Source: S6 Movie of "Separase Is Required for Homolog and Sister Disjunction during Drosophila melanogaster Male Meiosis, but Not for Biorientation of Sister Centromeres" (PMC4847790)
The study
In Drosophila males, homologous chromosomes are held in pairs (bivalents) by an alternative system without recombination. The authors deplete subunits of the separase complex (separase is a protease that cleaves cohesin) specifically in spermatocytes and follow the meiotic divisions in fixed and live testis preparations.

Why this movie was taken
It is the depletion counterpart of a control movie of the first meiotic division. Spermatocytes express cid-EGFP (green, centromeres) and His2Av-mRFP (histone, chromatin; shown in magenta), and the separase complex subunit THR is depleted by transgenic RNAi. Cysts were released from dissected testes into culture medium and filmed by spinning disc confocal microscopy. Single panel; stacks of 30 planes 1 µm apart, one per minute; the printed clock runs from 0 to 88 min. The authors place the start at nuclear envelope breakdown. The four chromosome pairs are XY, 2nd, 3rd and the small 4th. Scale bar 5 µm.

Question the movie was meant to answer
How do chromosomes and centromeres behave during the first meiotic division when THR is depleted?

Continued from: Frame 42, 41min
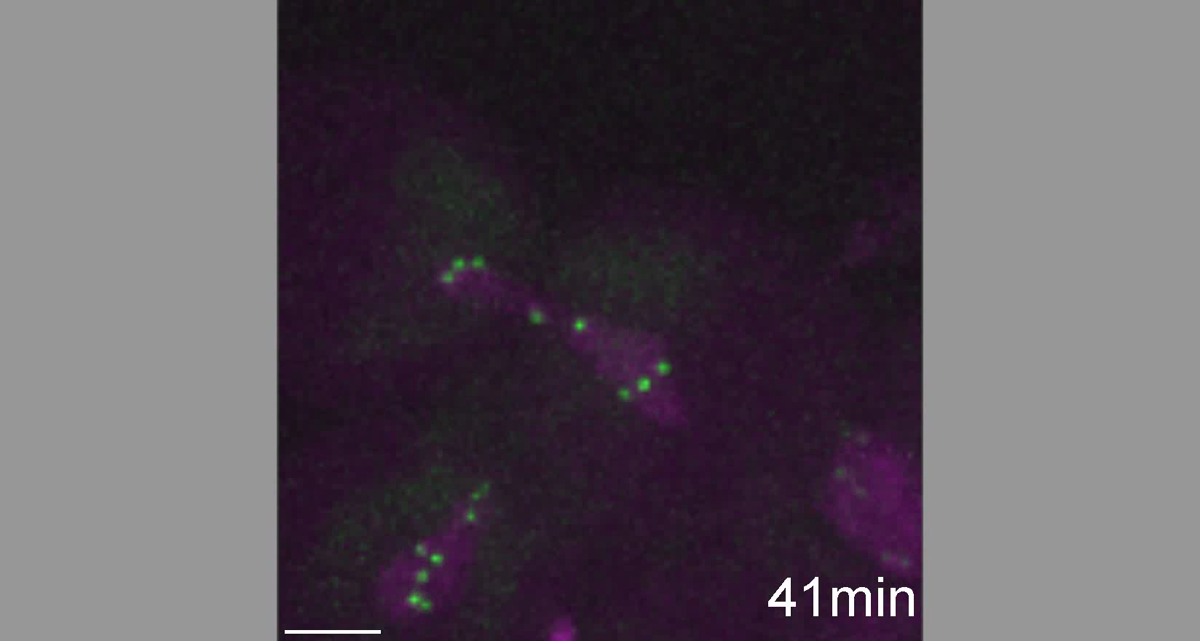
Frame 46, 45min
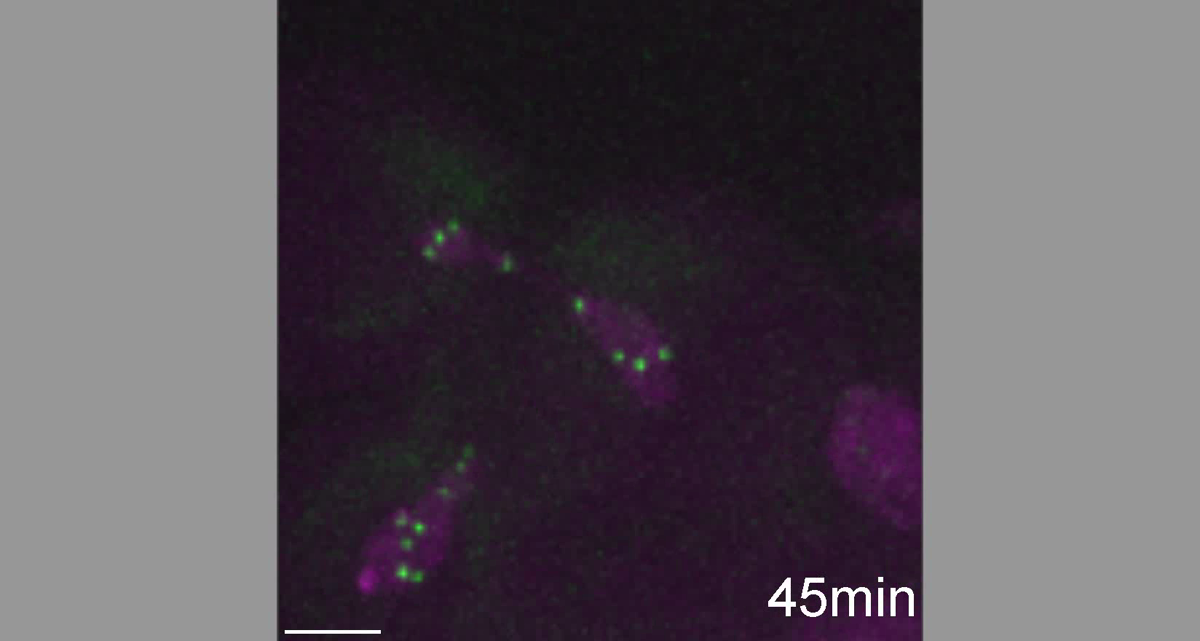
The spermatocyte keeps drawing its linked chromosomes apart, and most of the stretching is now in the bridge itself. The two middle centromeres separate steadily, from about 2.3 to 4.4 µm, while the outermost span grows only from about 12 to 13 µm. Each middle centromere therefore moves closer to the three on its own side, giving a 3+1 / 1+3 arrangement. This fits their being homologs drawn in opposite directions, by kinetochore fibres, the closing furrow, the separating daughter lobes or a mix of these.

The His2Av-mRFP bridge between them thins to a faint thread that can still be followed across the gap, so the two sides are still joined at 45 min. Delayed release by residual separase would leave a thread like this for a while, so its thinness alone does not show permanent linkage. Although centromeres divide 4:4, one side holds roughly four-fifths of the chromatin signal, as expected if chromosome arms remain entangled or linked and end up together on one side of the furrow. Equal centromere numbers thus do not mean normal segregation.

The neighbour's chromatin remains a single tapered body, with three centromeres in its narrow tip and five in its bulk.

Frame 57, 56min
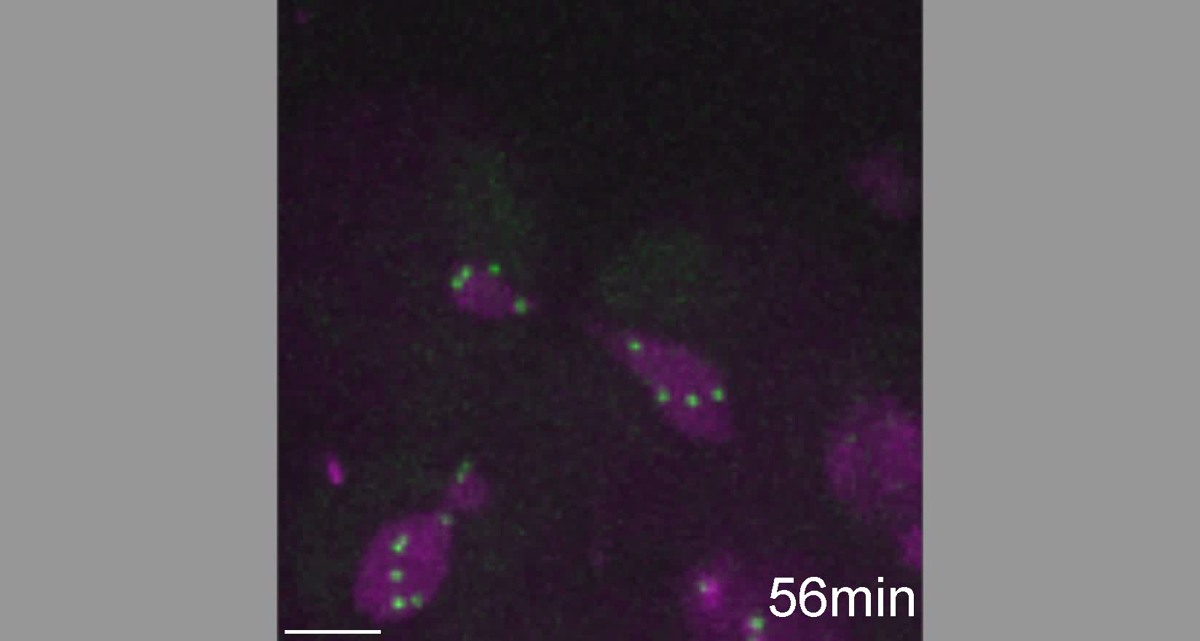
The spermatocyte appears to be passing into telophase with its chromosomes divided only crudely. The middle centromeres keep parting, but slowly, from about 4.4 to 6.4 µm over 11 minutes, while the outermost span grows only from about 13 to 15 µm. The smaller His2Av-mRFP mass rounds up by 56 min, probably as pulling relaxes and a nucleus begins to reform. The larger mass stays tapered, with chromatin trailing past its middle centromere toward the other daughter, as expected of arms recently or still linked. The thread fades below clear detection, so breakage, late release and extreme thinning all remain possible.

The neighbour's chromatin necks into a large rounded lobe with five centromeres and a small lobe with two, the eighth lying at the neck. This 5:1:2 arrangement suggests that linked homologs were dragged together, so the apparent 4:4 split is not typical of every cell. Neither cell shows more than about eight spots, so sister centromeres remain visibly together.

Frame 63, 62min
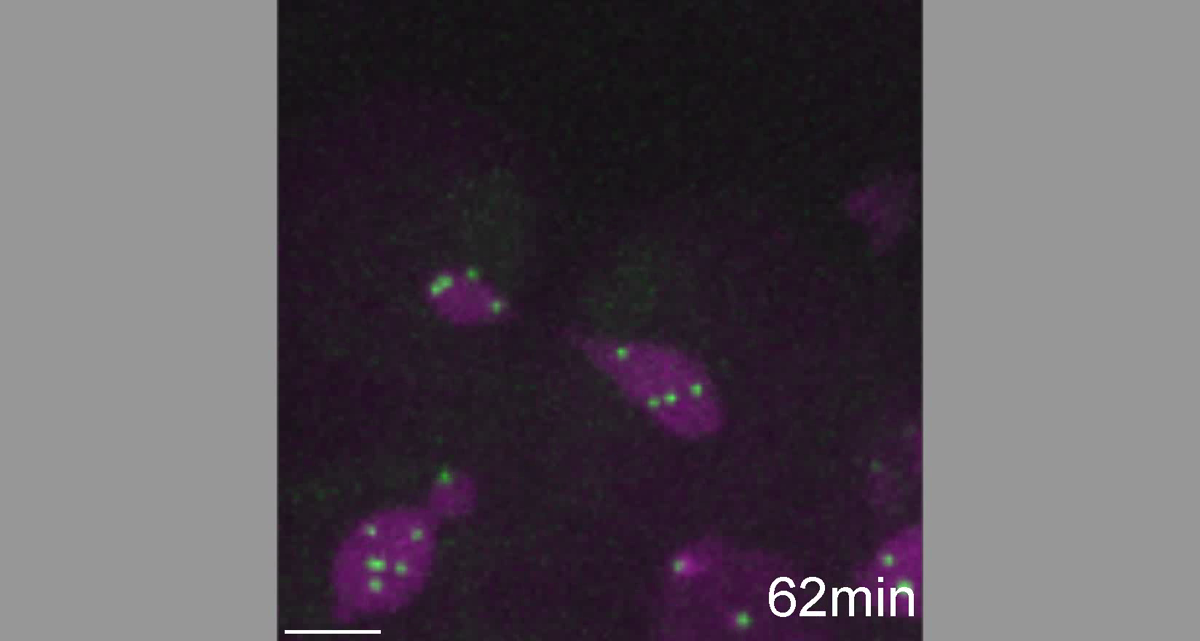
The pulling has largely stopped, and both cells are settling into telophase as nuclei reform around unequal chromatin masses. In the central cell the outermost centromeres stay about 14.5–15 µm apart and the middle two gain only about half a micron. Both His2Av-mRFP masses swell and brighten, their combined signal rising by over a third in six minutes, as nuclei do when they take up histone again; nuclei in the control movie swell and brighten in the same way at this stage. The larger mass still points a tapered tail at its partner, so re-forming has not erased the shape left by stretching. Whether a thread still joins the halves remains unresolved.

The neighbour is more telling. Its neck centromere slips back into the large lobe by about 58 min, and the six centromeres there spread out as the lobe rounds, probably because spindle tension is falling while linked chromatin recoils. The two in the small lobe come too close together at its tip to resolve. The 5:1:2 arrangement thus becomes 6:2, with the lobes still joined. If all eight spots are homologous centromeres with sisters together, at least two bivalents have gone whole to one side, as expected if THR loss blocks homolog release.

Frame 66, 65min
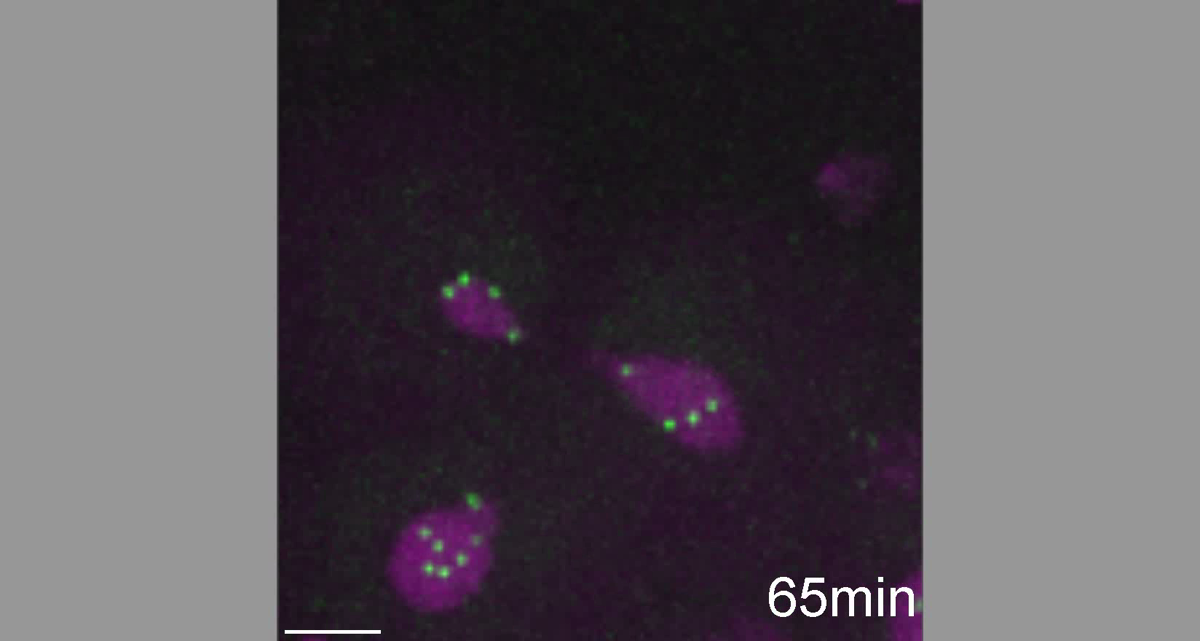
The central cell is losing the tension that held its halves apart. The outermost centromeres hold at about 15 µm, but the middle two approach each other, from about 6.9 to 6.1 µm, reversing their long separation. The smaller His2Av-mRFP mass lengthens, with its middle centromere at the tip facing its partner. A residual elastic linkage could cause this as kinetochore fibres release. However, I see no clear thread across the gap of about 3.5 µm between the chromatin ends, and reshaping of the re-forming nuclei or tilt would also bring these two centromeres closer.

The neighbour keeps its 6:2 division. Its small lobe stands clear until 64 min, with its two centromeres resolved, and at 65 min it overlaps the large lobe, bringing its centromeres about 2 µm closer. So sudden a change with the small lobe still visible as a bump on the large one is most simply the joined pair turning in depth, so that one lobe lies in front of the other. It is not good evidence that the chromatin has recoiled into one mass or that the furrow has regressed.

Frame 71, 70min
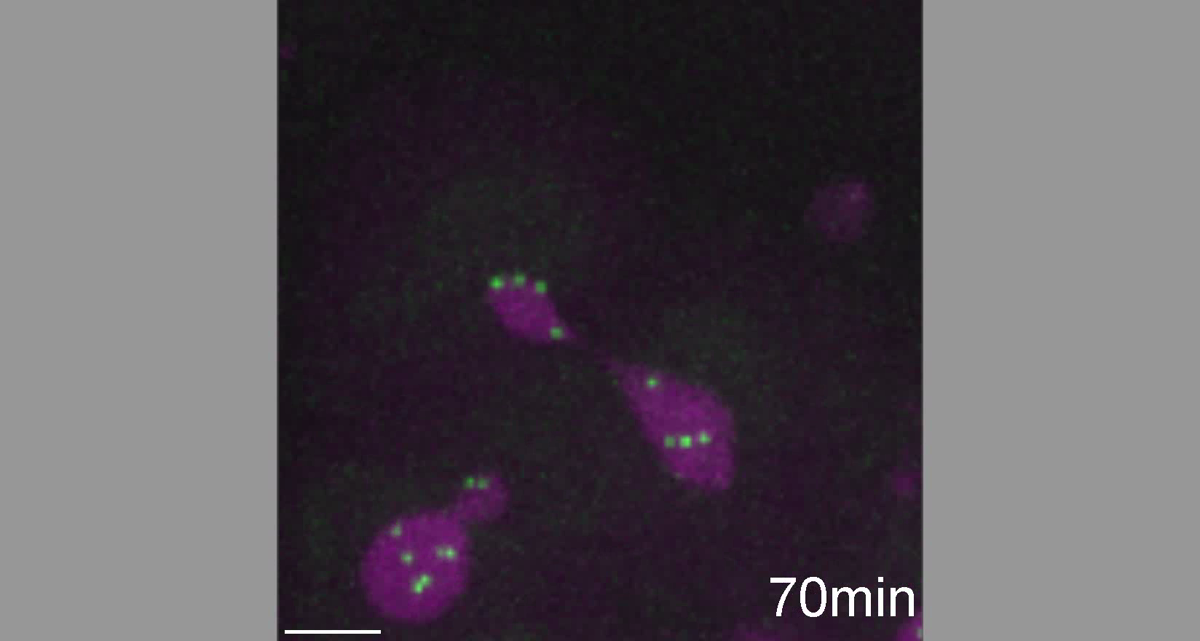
The central cell's two halves are drawing closer as their nuclei re-form. The middle centromeres ease from about 6.1 to 5.6 µm apart, the outermost span shortens from about 15 to 13.5 µm, and the gap between the pointed chromatin ends narrows from about 3.5 to under 2 µm. A faint His2Av-mRFP streak enters the gap at 67 and 70 min, but it does not stand clearly above background all the way across, so a surviving thread is possible rather than shown. Linked arms recoiling as poleward pull fades would explain the shortening; relaxing daughter cells, swelling nuclei or tilt could contribute. Breakage also remains possible, because in other THR-depleted spermatocytes the bridge is often cut by cytokinesis in the end (PMC7529252). The larger mass remains tapered toward the gap, through tension or simply as a shape left by stretching.

The neighbour's small lobe stands clear again by 67 min on a narrow neck, as rotation of the joined pair would predict. Its two centromeres resolve again at 70 min, with six in the large lobe, and the 6:2 split persists. The total of eight shows sister centromeres still together, but they stay together in a normal meiosis I too, so this does not report on separase.

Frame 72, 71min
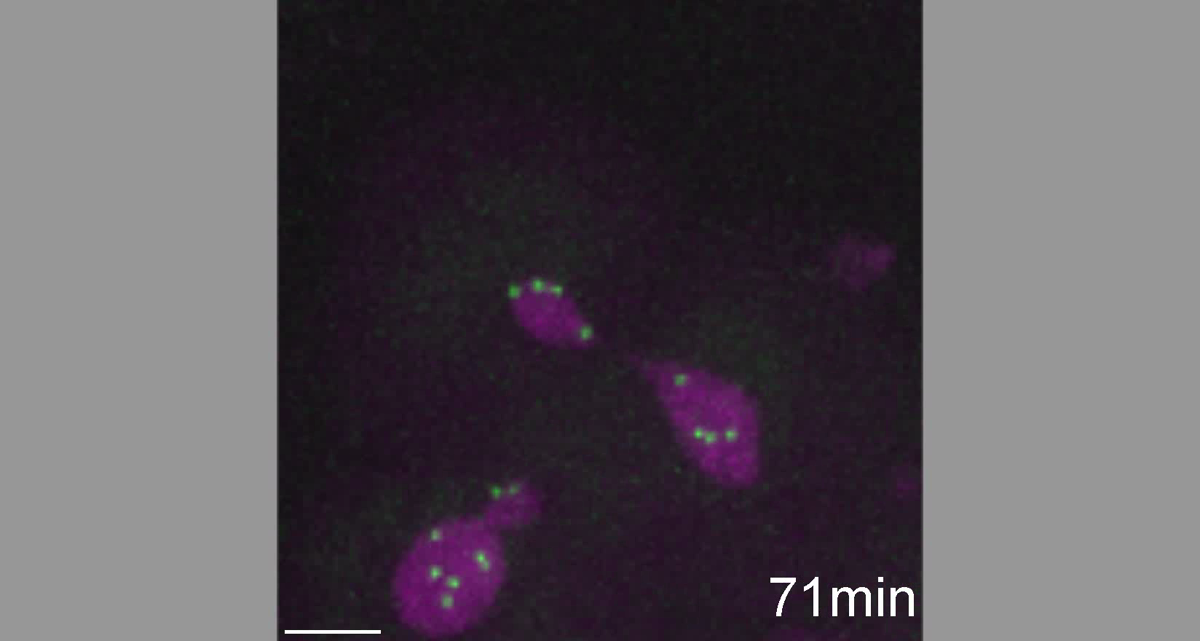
The central cell's two chromatin masses keep their positions, and their approach has paused over this minute: the middle centromeres stay about 5.5 µm apart and the outermost about 13.5 µm. Both cells move together by about 1.5 µm, so that shift is drift of the preparation rather than spindle movement. The larger mass still tapers toward its partner, with a faint His2Av-mRFP trace across part of the gap. This is compatible with a surviving chromatin linkage, but the trace is too dim to tell a thread from two tapering ends.

The neighbour keeps its 6:2 split, with a chromatin neck joining the lobes, so this cell's chromatin is plainly still in one piece. Within its large lobe, two nearly touching centromeres now lie about 1 µm apart and another close pair has turned, probably because the lobe is rotating or its centromeres are no longer held firmly by kinetochore fibres. These are not new sister splits, because the total remains eight. Sister centromeres normally stay together through meiosis I, so this is what a control cell would show as well.

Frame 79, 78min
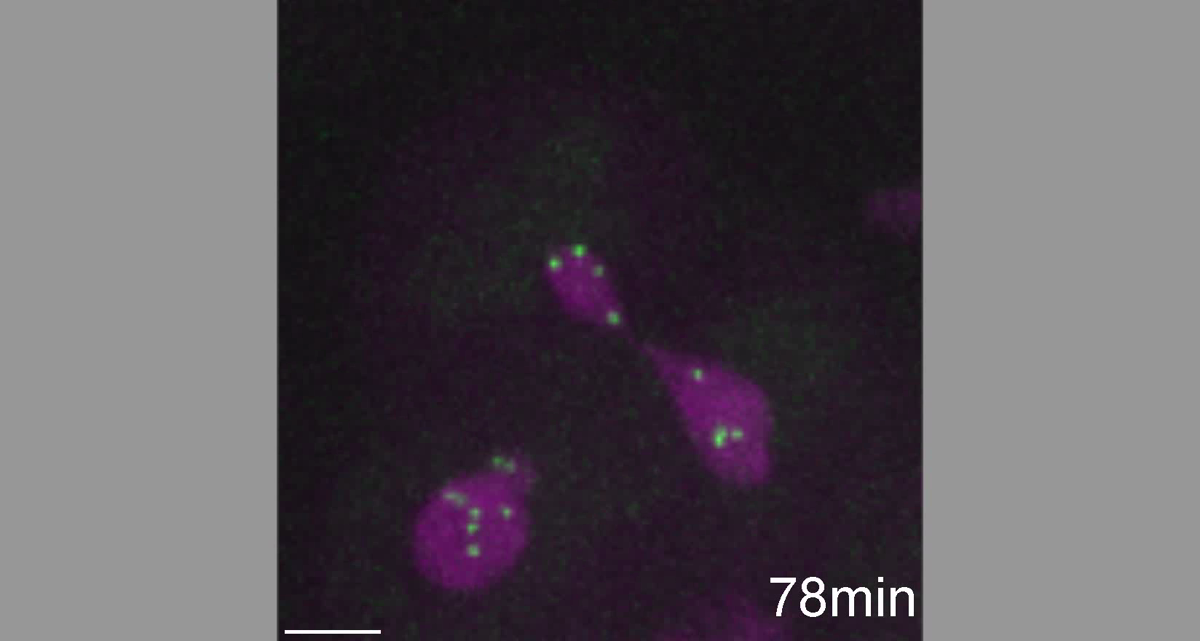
The central cell's two halves still face each other, and a connection between them is now easier to see. The smaller His2Av-mRFP mass gradually swings to point at its partner and draws into a taper, and by 78 min the two tips are about 1 µm apart with faint chromatin between them. Signal above background across the whole gap favours a surviving linkage that aligns the masses. Two re-forming nuclei crowded against the same narrow neck between the daughters could look similar, so it is not proof. The approach is nearly spent, as the middle centromeres shorten only from about 5.5 to 5.3 µm and the outermost from 13.5 to 13 µm. The three outer centromeres of the larger mass gather to within about 1 µm from 73 min on, perhaps through nuclear reorganisation or simply rotation.

The neighbour's small lobe stays on its neck until 77 min, then largely overlaps the large lobe at 78 min. A similar overlap reversed earlier, so rotation is likelier than collapse. The large lobe's six centromeres keep rearranging, briefly into a row, consistent with loss of firm kinetochore attachment. With eight spots per cell, sister centromeres still have not visibly separated.

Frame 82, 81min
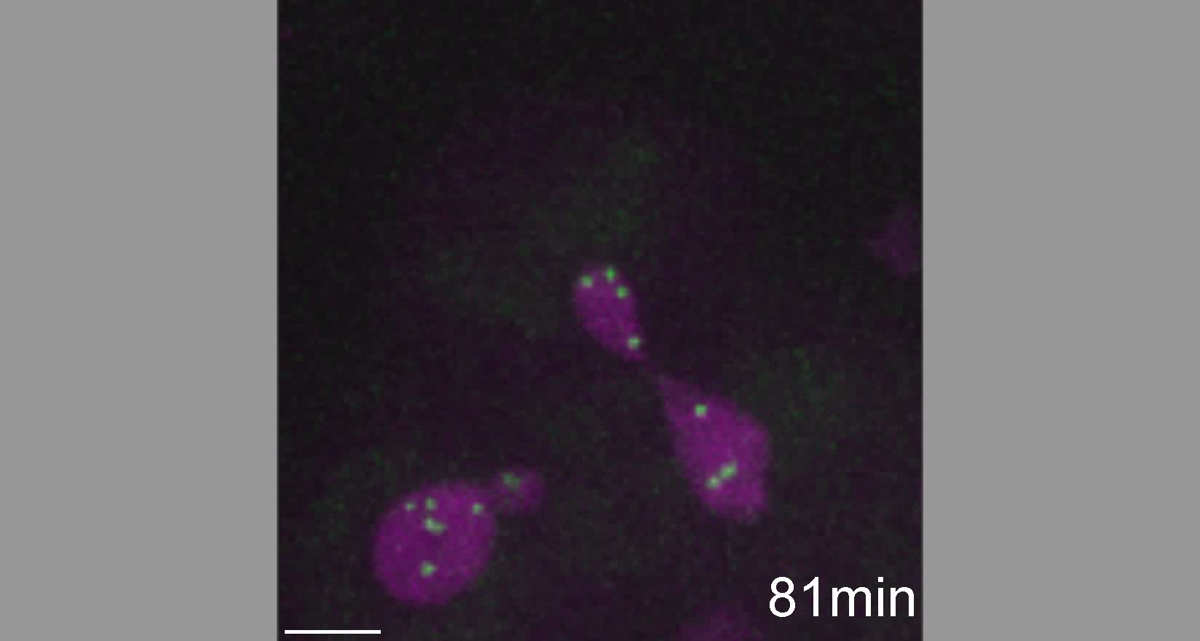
Both cells remain in a late, low-tension state, with their chromatin masses still connected. In the central cell the middle centromeres come only slightly closer, from about 5.3 to 5.0 µm, and the outermost span eases from about 13 to 12.5 µm. This could be the last of the recoil, but a small tilt would look the same. The two His2Av-mRFP masses turn together and keep their pointed ends facing across a gap of just over 1 µm with faint chromatin in it, as a surviving tether would predict.

The neighbour's small lobe reappears on a clear chromatin neck by 79 min, confirming that its overlap at 78 min was rotation rather than collapse, and the 6:2 split persists. The two centromeres in that lobe blur into one patch by 81 min, as they have done reversibly before, while the six in the large lobe keep shifting, probably because kinetochore fibres no longer hold them. No extra centromeres appear in either cell, so sister cohesion still appears intact.

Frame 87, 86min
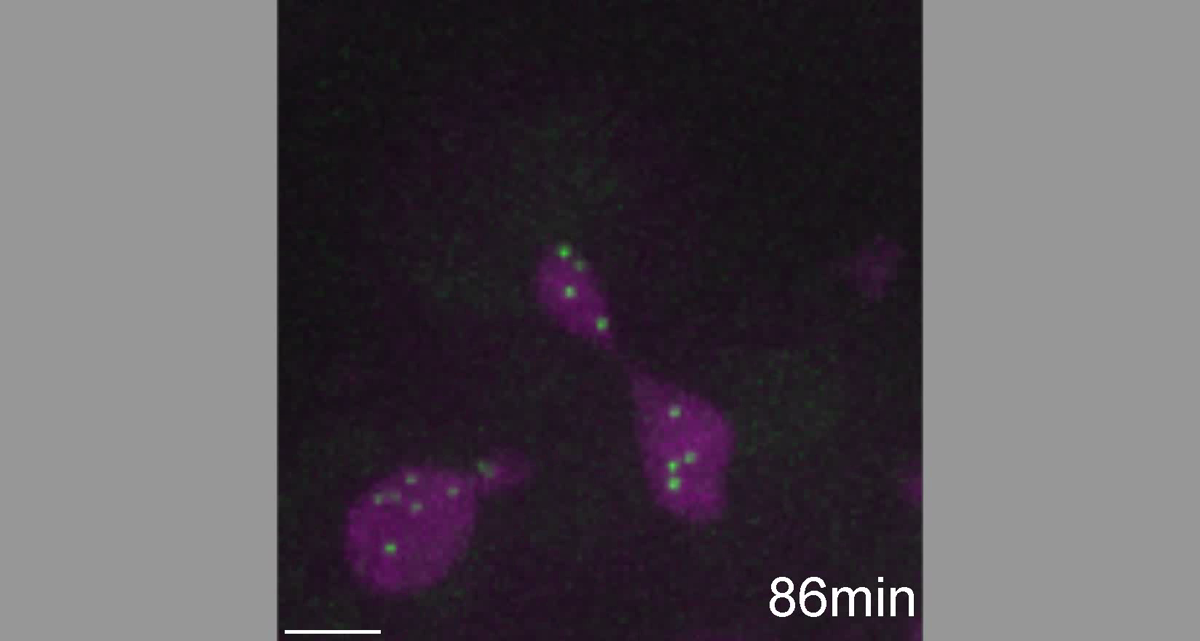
The two cells remain in their late, joined state, but the central cell's slow shortening has reversed. Its middle centromeres move steadily apart, from about 5.0 to 5.9 µm, and the outermost span lengthens from about 12.5 to 13.5 µm. This weakens my 81-min reading of a final recoil. Turning of the pair in depth is probably the simplest explanation, because centromeres also rearrange inside both masses, although slight separation of the daughter lobes could stretch the tether again. The pointed His2Av-mRFP tips nearly touch at 82 min and still face each other across faint chromatin, so a connection probably persists.

In the larger mass, the three clustered centromeres, two of them overlapping before, resolve into separate spots from 83 min. The 4:4 count therefore stays secure, with no sign of sister splitting. The neighbour keeps its chromatin neck and six centromeres in the large lobe; the small lobe's pair overlaps on its neck side, leaving the 6:2 division unchanged.

